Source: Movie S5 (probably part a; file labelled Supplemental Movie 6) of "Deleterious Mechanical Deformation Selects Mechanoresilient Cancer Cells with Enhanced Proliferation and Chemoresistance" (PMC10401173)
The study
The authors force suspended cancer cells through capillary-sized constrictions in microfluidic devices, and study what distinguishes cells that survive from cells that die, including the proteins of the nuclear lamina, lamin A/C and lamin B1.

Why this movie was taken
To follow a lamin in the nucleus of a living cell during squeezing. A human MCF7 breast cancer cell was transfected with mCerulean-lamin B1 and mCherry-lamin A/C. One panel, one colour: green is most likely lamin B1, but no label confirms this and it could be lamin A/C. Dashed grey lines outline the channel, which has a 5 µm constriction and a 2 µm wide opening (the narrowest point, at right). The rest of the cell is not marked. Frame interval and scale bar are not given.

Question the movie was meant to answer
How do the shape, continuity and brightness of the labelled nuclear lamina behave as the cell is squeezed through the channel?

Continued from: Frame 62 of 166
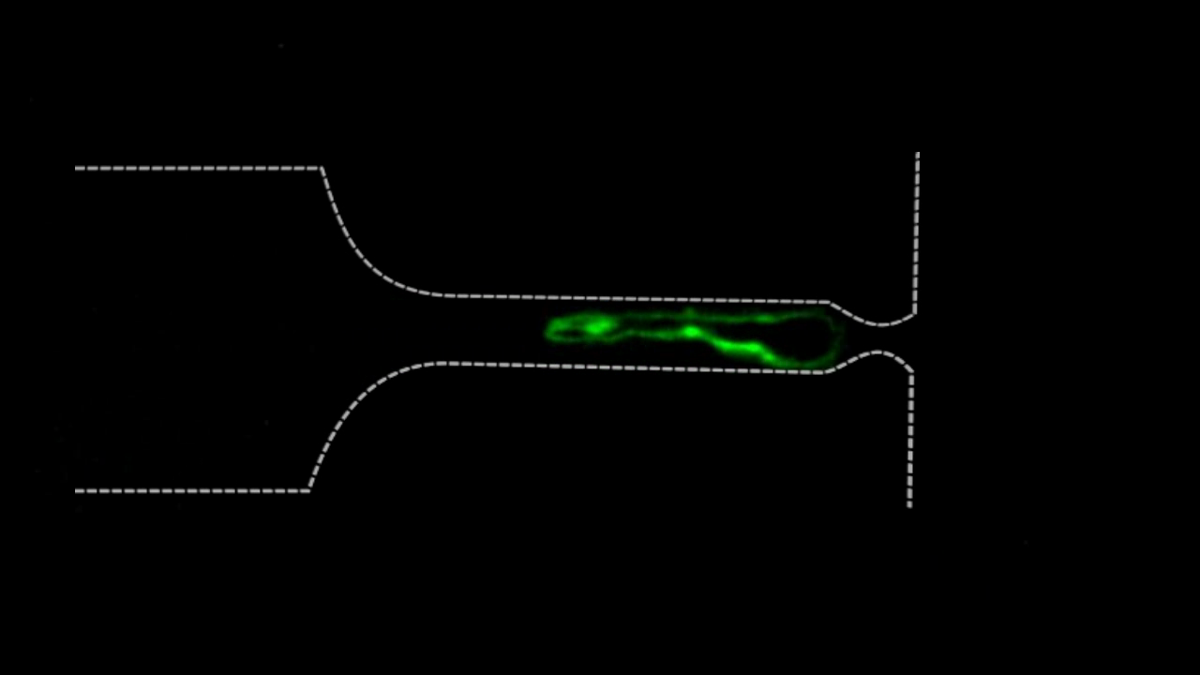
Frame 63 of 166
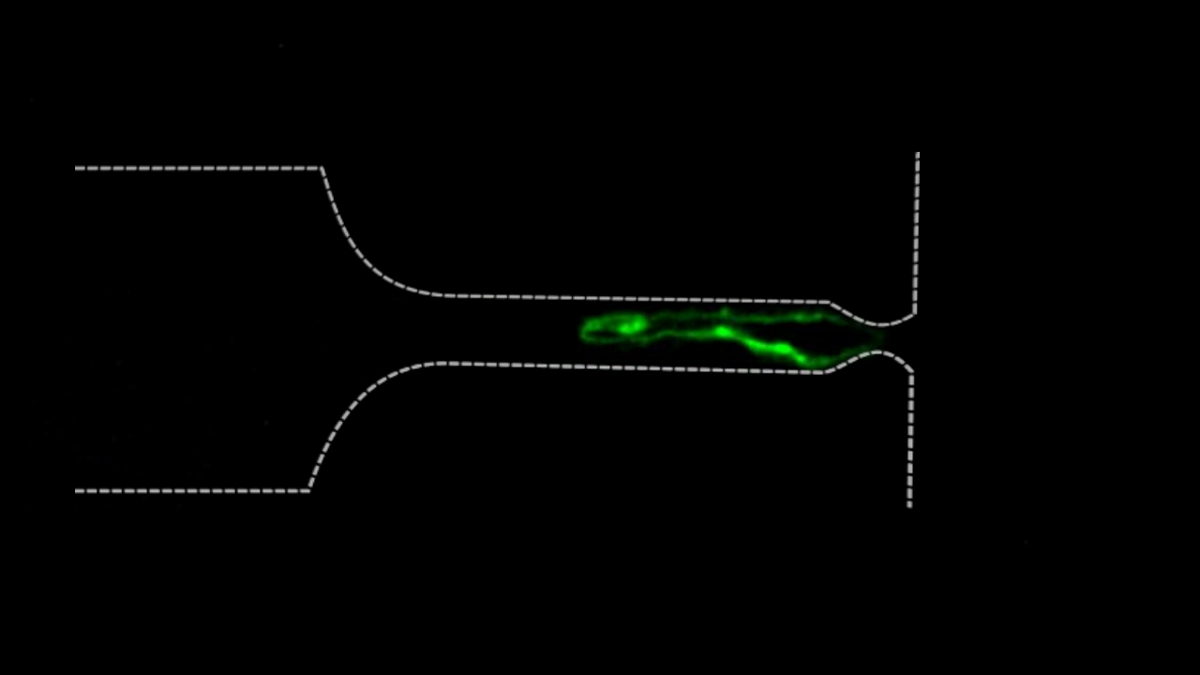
The nucleus has begun its second, harsher deformation: its front lobe, blunt and over 4 µm wide a frame ago, is now a cone whose point has reached the 2 µm opening. The rear, lamin dot and kinked band all move forward together by about 2.5 µm while the tip gains nearly 3 µm, so the new strain is confined to the front. The body advances more slowly than the average of the last two frames, probably because the taper adds resistance.

The cone adds only about 0.4 µm of length, too little to offset its narrowing in this section, so its contents probably shift backward or out of plane. Lamina at the point is very faint, but its two sides can still be followed, converging to about 1 µm apart near the end, with no gap clearly visible. Stretching could dilute the meshwork there, but it was already weak, and focus or motion blur could contribute. Small gaps cannot be excluded, though no bleb shows beyond the opening. The dense band keeps its kinks, so gathered slack has not visibly been recruited.

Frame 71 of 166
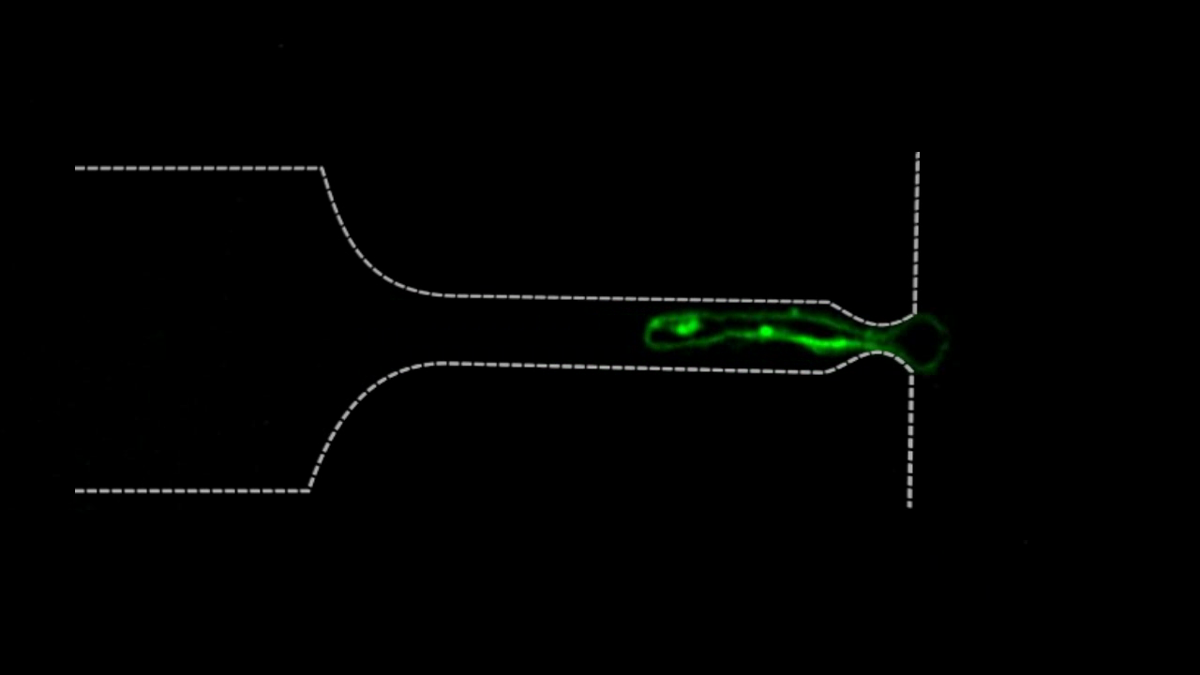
The nucleus is being pushed through the 2 µm opening, and its front reopens beyond it, making an hourglass. Entry slows to roughly 0.5 µm per frame, then the whole nucleus jumps about 1.5 µm in the last frame as the emerged lobe swells to just over 4 µm wide. Length stays nearly constant, so contents probably flow forward through the neck, where the two sides of the lamina almost merge. The companion recording supports this: nucleoplasmic lamin A/C fills the new lobe.

A faint, grainy rim surrounds the new lobe, so it is not a lamin-free bleb, and the faint point seen earlier was probably not a large gap. Small breaks remain possible. The dimness was already present, so new stretching need not explain it.

Earlier sliding now reverses: the lamin dot falls about 2 µm behind the upper-rim speck, the flank behind it shortens, and the kinked band ahead straightens and partly separates from the dot. The gathered slack is probably now being drawn into the neck, perhaps with drag along the lower side, although rotation could contribute.

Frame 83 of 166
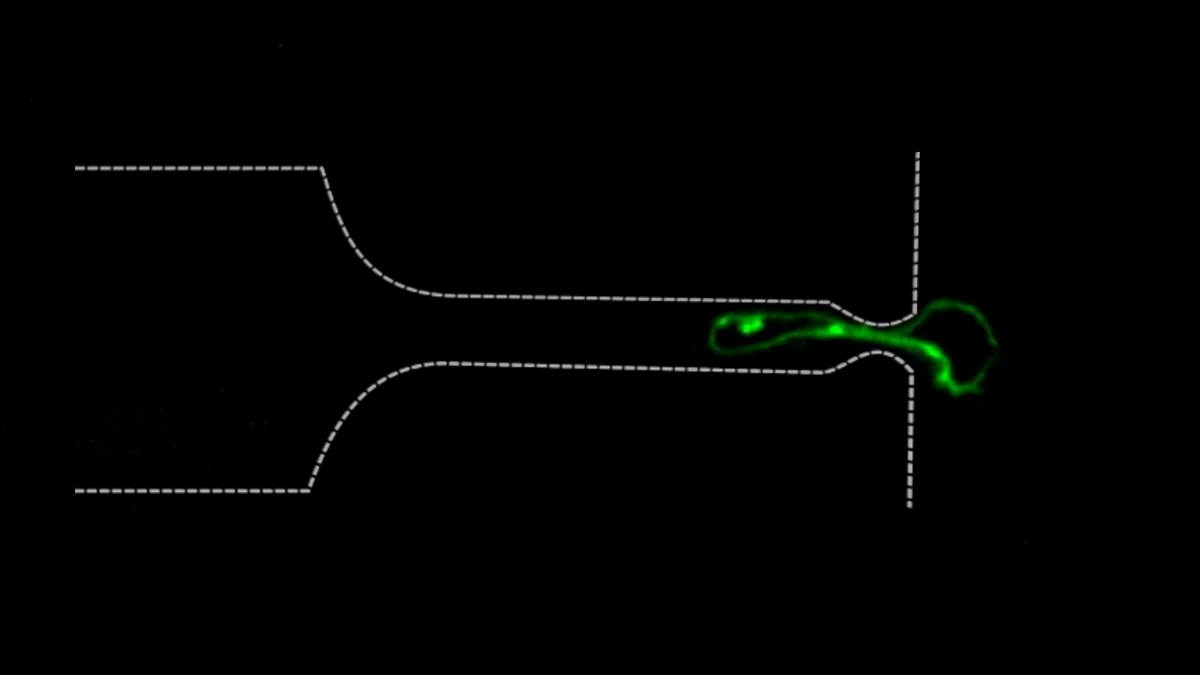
The nucleus is refilling beyond the 2 µm opening while its rear is still squeezed. The emerged lobe widens from about 4.4 to 7 µm, while the rear advances about 4.7 µm and the tip only 3.5 µm, shortening the nucleus by just over 1 µm. Pressure on the rear probably drives chromatin and nucleoplasm forward through the neck, and the lobe then relaxes sideways once unconfined. Progress is steady at first, then roughly halves in pace, perhaps because the remaining rear lobe, still about 3 µm wide, must enter the taper.

The lamin dot reaches the taper, and the two sides of the lamina behind and through the opening now run almost fused. The thick band has passed through and buckles around the lower exit edge, so the slack I thought was being drawn into the neck was carried through rather than used up.

The lobe's flanks roughly double in brightness as better-supplied lamina emerges behind them or comes into focus, but its leading pole does not follow. It stays about a third as bright as the flanks and falls briefly almost to background in short stretches. The weakness carried in at the front therefore persists as the lobe expands, which fits a locally thin meshwork. No bleb is outlined, and the stretches do not yet form a lasting gap.

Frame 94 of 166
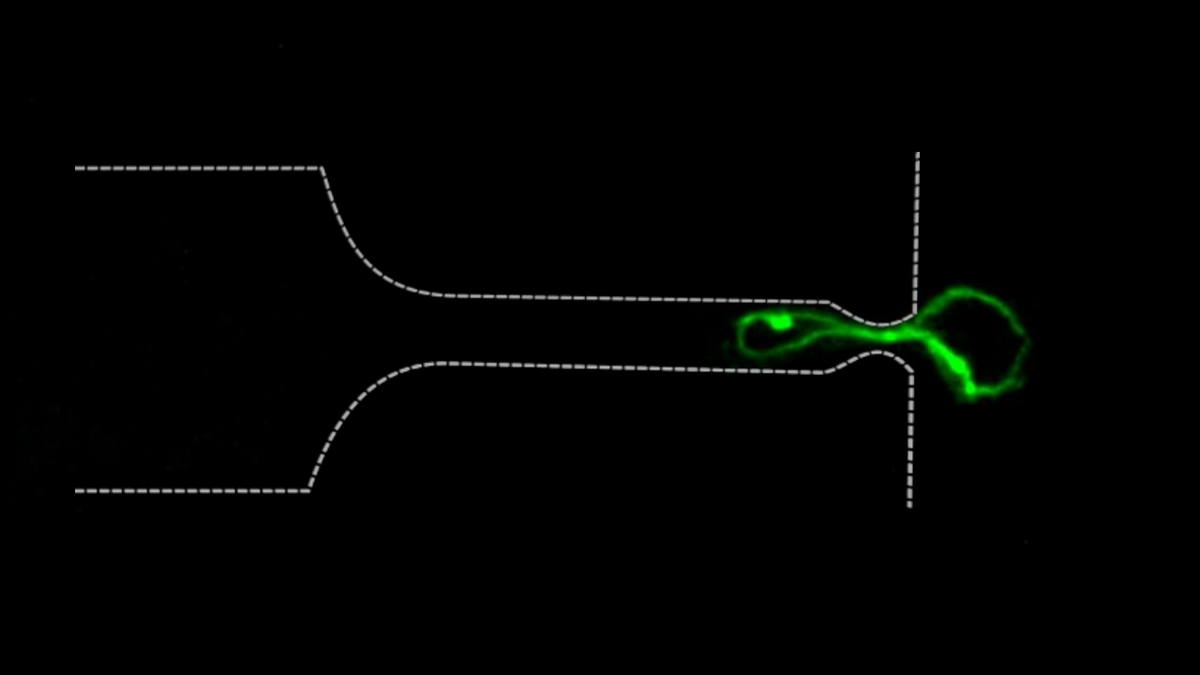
The nucleus is still being transferred through the 2 µm opening, at a slow, steady creep of about 0.2 µm per frame, the reduced pace it had already reached. Tip and rear each advance about 2 µm, so length barely changes. The emerged lobe widens from about 7 to 8 µm while the rear lobe shortens, consistent with chromatin and nucleoplasm still flowing forward.

The lower lamina slides much faster than the nucleus as a whole. The lamin dot moves about 4 µm and reaches the narrowest point, while the rear folded bar keeps pace with the rear pole. The flank behind the dot therefore lengthens by about 2 µm, and the band ahead shortens by about 3 µm, becoming thicker and brighter. The sheet is probably being drawn out behind the opening and piled up beyond it, although rotation could contribute.

The rim brightens even at the rear, and granules behind the nucleus in the companion recording fade around frames 90 to 92, so a focal shift probably contributes. The leading pole brightens too, but remains less than half as bright as the lobe's flanks. It is traceable and without a clear bleb, and is still the weakest part of the shell.

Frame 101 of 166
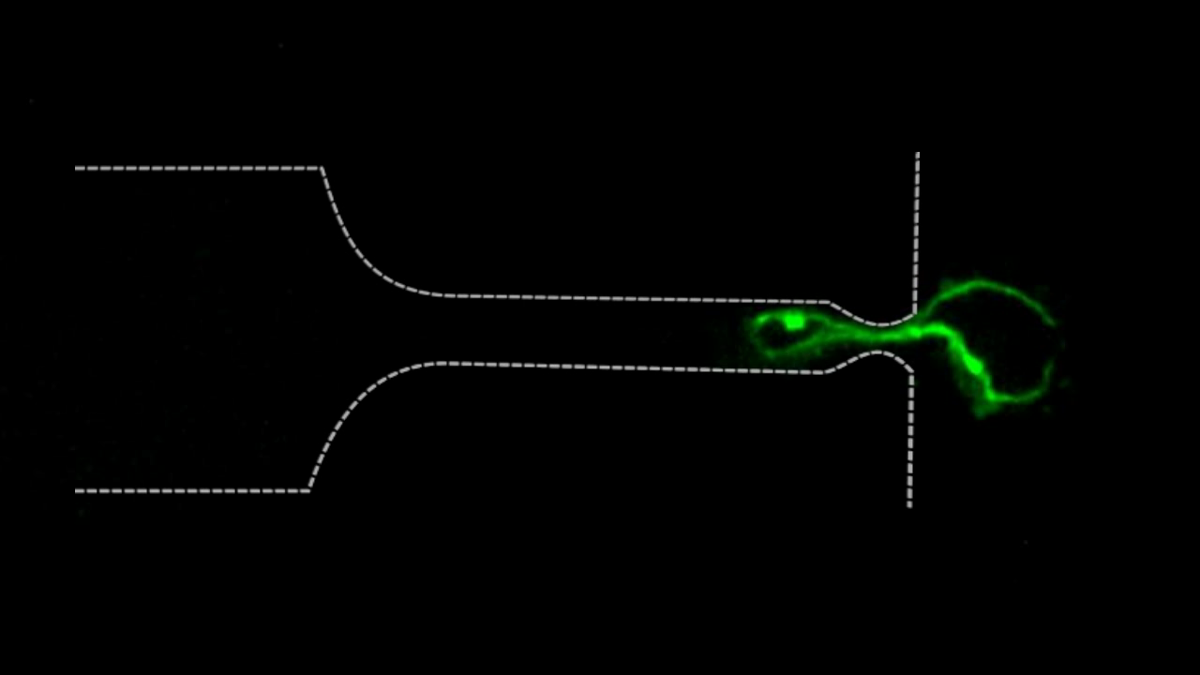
The emerged lobe is still swelling, and its leading lamina now parts. The tip creeps about 2 µm while the rear gains only about 1 µm, and the lobe widens from about 8 to nearly 9 µm. Chromatin and nucleoplasm are probably still being driven forward from the shrinking rear lobe.

The front rim fades over three frames and opens at frame 97. The gap then widens each frame from about 1.7 to 2.7 µm, with only faint specks left in it. In the companion recording lamin A/C fades at the same place relative to the flanks, so both meshworks appear to thin or part there. Nuclear rims in other cancer cells lose lamin B at strongly curved tips, where rupture follows (PMC8928808). The flanking rim stays sharp, so general defocus is unlikely, but local tilt could contribute. Lamin loss alone cannot show membrane rupture.

A second change starts alongside: diffuse lamin B1 appears beside the rear lobe, on its lower side, and brightens steadily. It lies inside the channel, opposite the front gap, so lamin may be leaving the shell or an edge of envelope may be tilting into view.

The lamin dot clears the narrowest point, advancing nearly twice as far as the rear folded bar. The thick band stays bright and bent, so gathered lamina on the lower side has not visibly supplied the weakened front.

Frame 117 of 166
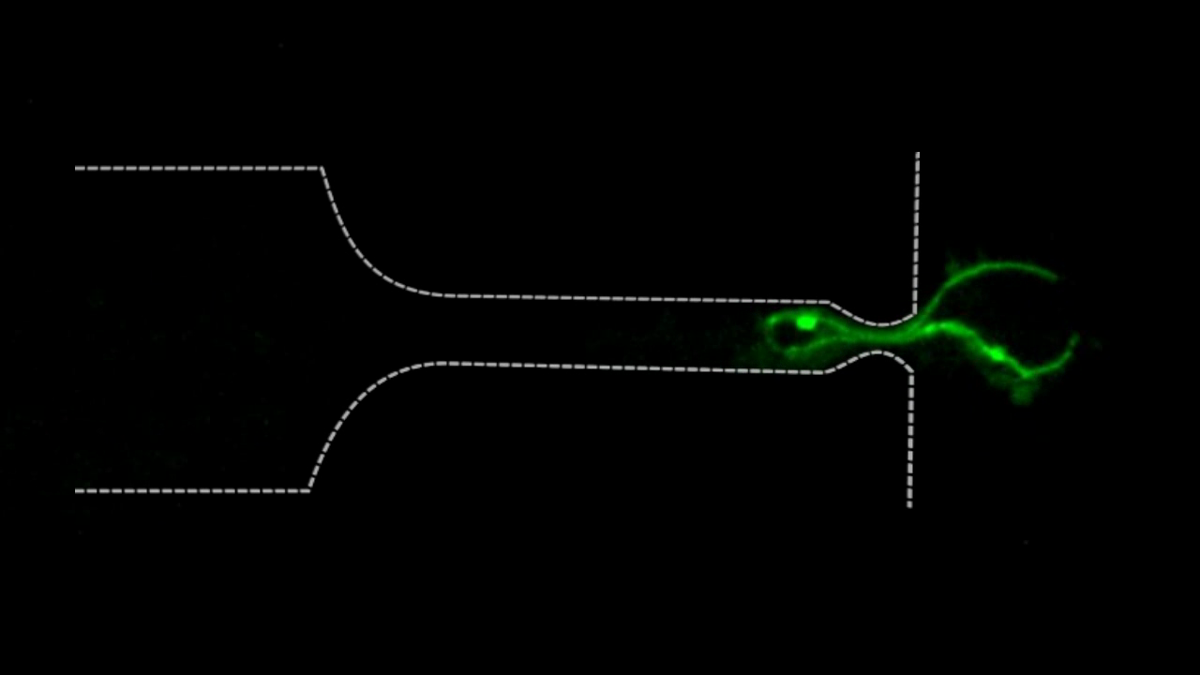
The nuclear shell stays open at its front, and the gap in the leading lamina widens gradually from about 2.7 to 4.2 µm by frame 114. In the last three frames the emerged lobe swings upward by 4 to 5 µm, but both free ends move together and the gap does not widen further. The swing therefore turns an already open shell rather than tearing it. The rear gains only about 1 µm, nearly all before the swing, so rear feeding does not drive it; flow at the exit is a likelier cause. Both flanks stay sharp, which favours a real parting over defocus. Membrane rupture and chromatin escape remain untested, because neither is labelled.

The thick lower band straightens during the swing and the lobe's signal falls by only about a tenth, so bending or tilt is enough to explain it and unfolding is not shown. Fuzzy lamin lies outside the upper rim and hangs as a tuft below the kink in the lower band.

The diffuse signal beside the rear lobe levels off by about frame 107. From then a faint haze also spans the channel to about 10 µm behind the nucleus, and lamin A/C appears there at nearly the same time in the companion recording. Haze that far from the envelope is unlikely to be out-of-focus rim, so both lamins have probably entered the trailing cytoplasm.

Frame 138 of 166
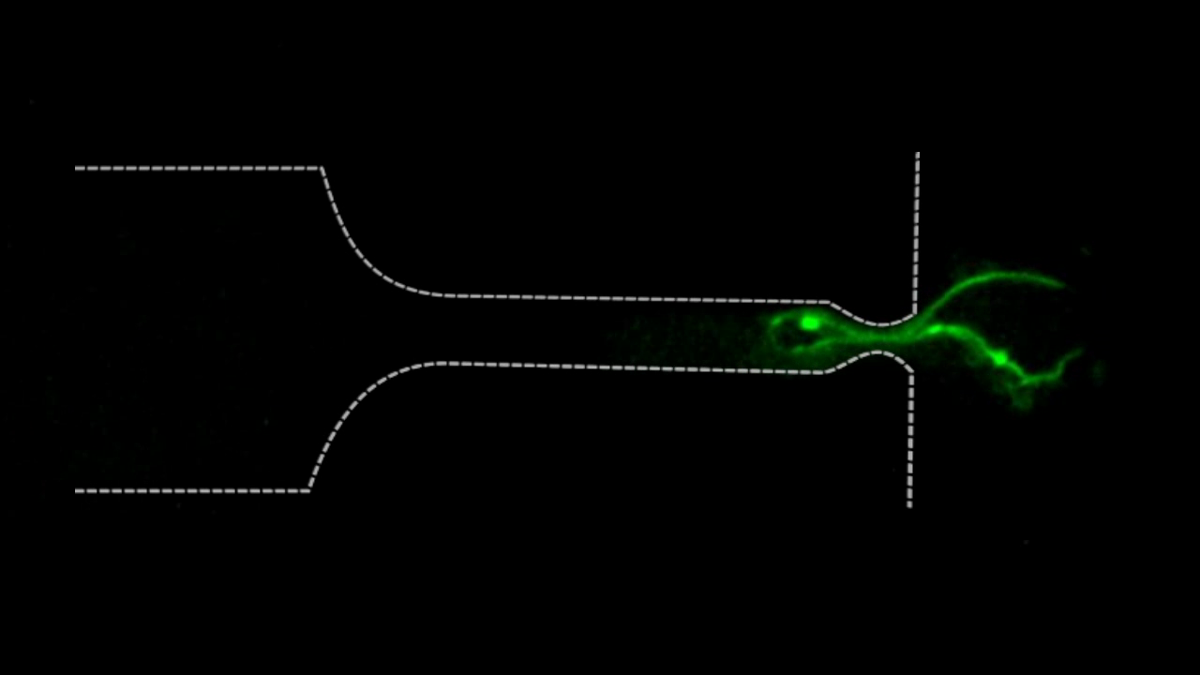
The nucleus has now stalled in the 2 µm opening, its rear gaining only about 0.3 µm, while its front shell stays open. Pressure is probably balanced by the pinched neck and rear lobe, or partly relieved through the opening if the envelope has ruptured.

The emerged lobe swings further up until about frame 123, then back down to about where it began, slightly lower. The gap persists throughout, ending near 5 µm, so rotation alone is a less likely cause. That the swing reverses fits changing flow at the exit. The lower free arm changes from a smooth arc to a kinked S, as a slack, unsupported edge would, though it remains sharp.

The diffuse haze behind the nucleus strengthens about fourfold, filling the channel's width without reaching farther back, while the patch beside the rear lobe holds steady. Labelled lamin has probably entered the trailing cytoplasm, by leakage of a soluble pool or by shedding with membrane. The haze ends along a fairly definite line that draws nearly 1 µm closer to the nucleus, as the cell's rear edge would if cytoplasm behind the stalled nucleus were draining forward. Rupture itself remains unmarked.

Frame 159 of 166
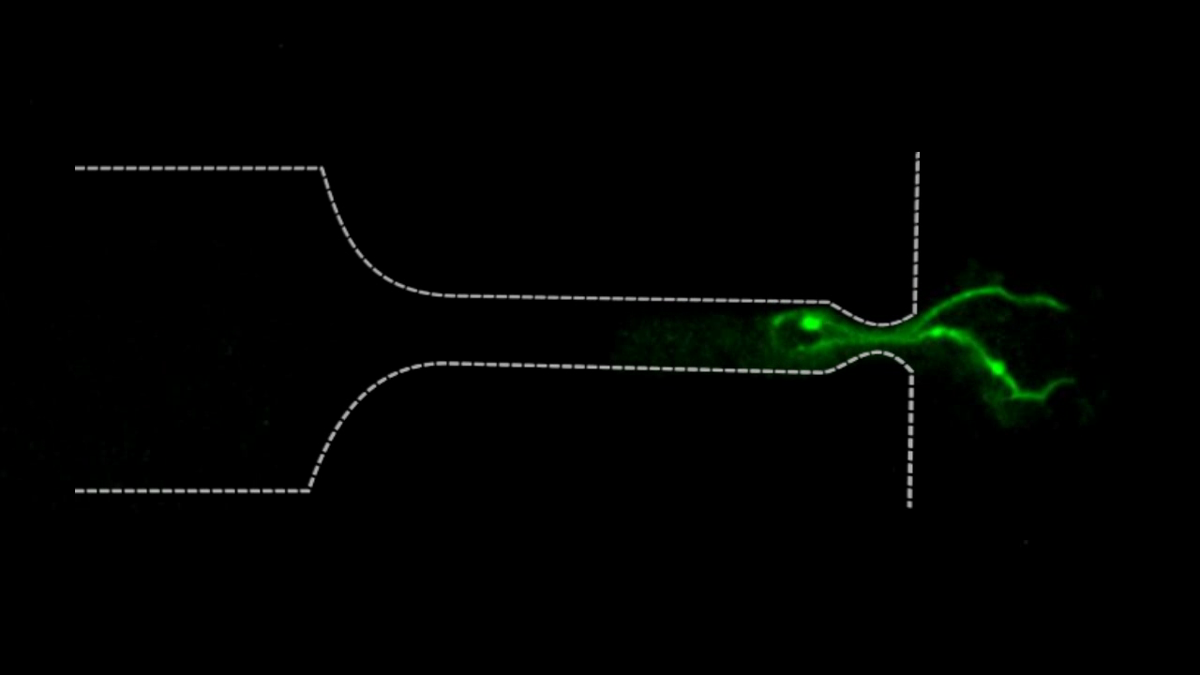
The nucleus stays lodged in the 2 µm opening, its rear and neck unmoving, and the open front shell shows no sign of closing. Soon after the last note the emerged lobe swings down by about 1.5 µm and then settles, keeping its width, and the gap holds near 5 µm. The upper free arm, until now a smooth arc, develops a wavy kink like the lower one. Both edges have therefore probably lost the tension a closed, pressurised shell would give them, although exit flow may bend them too.

Diffuse lamin B1 behind the nucleus nearly doubles but does not extend, ending fairly abruptly about 10 µm behind the rear pole. That edge is probably the cell's rear membrane, still holding labelled protein in the trailing cytoplasm. From other work, lamin A/C has a diffusible nucleoplasmic pool (PMC9617480), whereas farnesylated lamin B1 mostly stays membrane-bound. For lamin B1, spread through the connected ER or on membrane fragments is therefore likelier than simple leakage. Overexpressed lamin B1 that never joined the meshwork is another possible source.

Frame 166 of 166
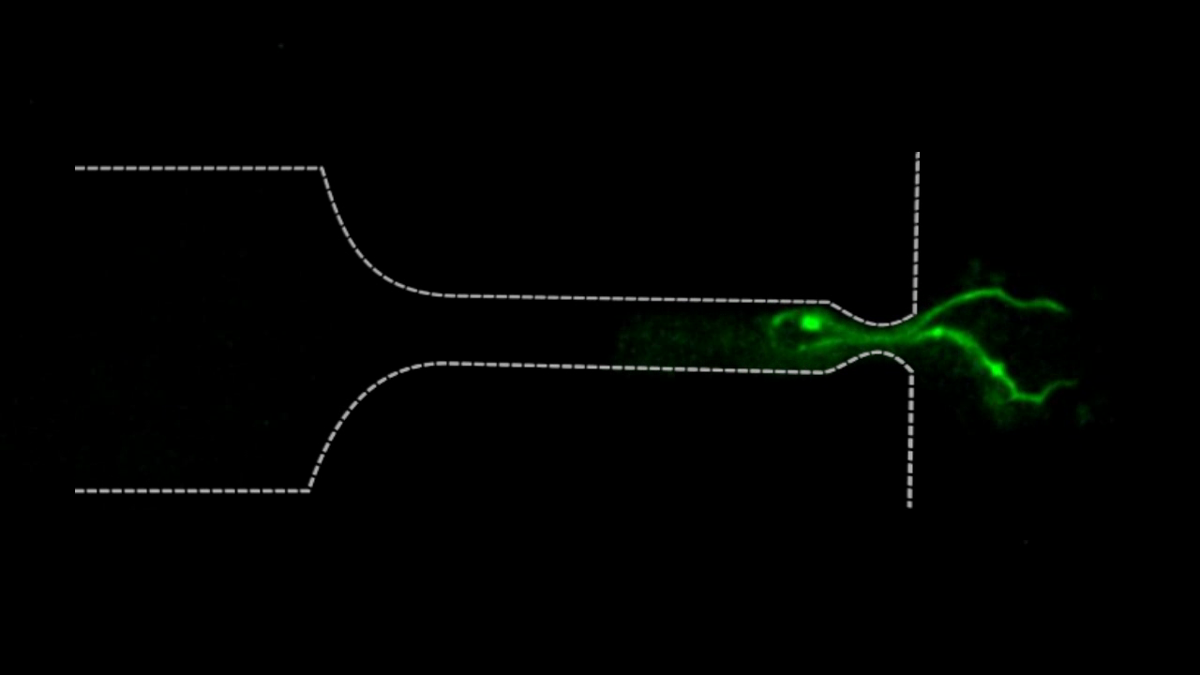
The nucleus has come to rest, still lodged in the 2 µm opening with its front lamina open. The rear pole, folded bar and neck do not move, the gap stays near 5 µm, and the diffuse lamin behind the nucleus neither extends nor clearly brightens. Driving pressure and resistance at the neck are therefore probably balanced.

Both free arms keep their kinks almost exactly, apart from a slight shift at the lower tip. The parted sheets now neither spring back nor flap, so exit flow is probably weak or steady, and the meshwork may have taken a lasting bend.

Over the whole movie, the lamina folded, slid and gathered through the 5 µm channel without a clear break, then lost continuity at the front of the lobe swelling beyond the 2 µm opening. Its flanks stayed bright, so the failure looks local. No resealing is visible, but membrane rupture and the cell's survival remain unknown.

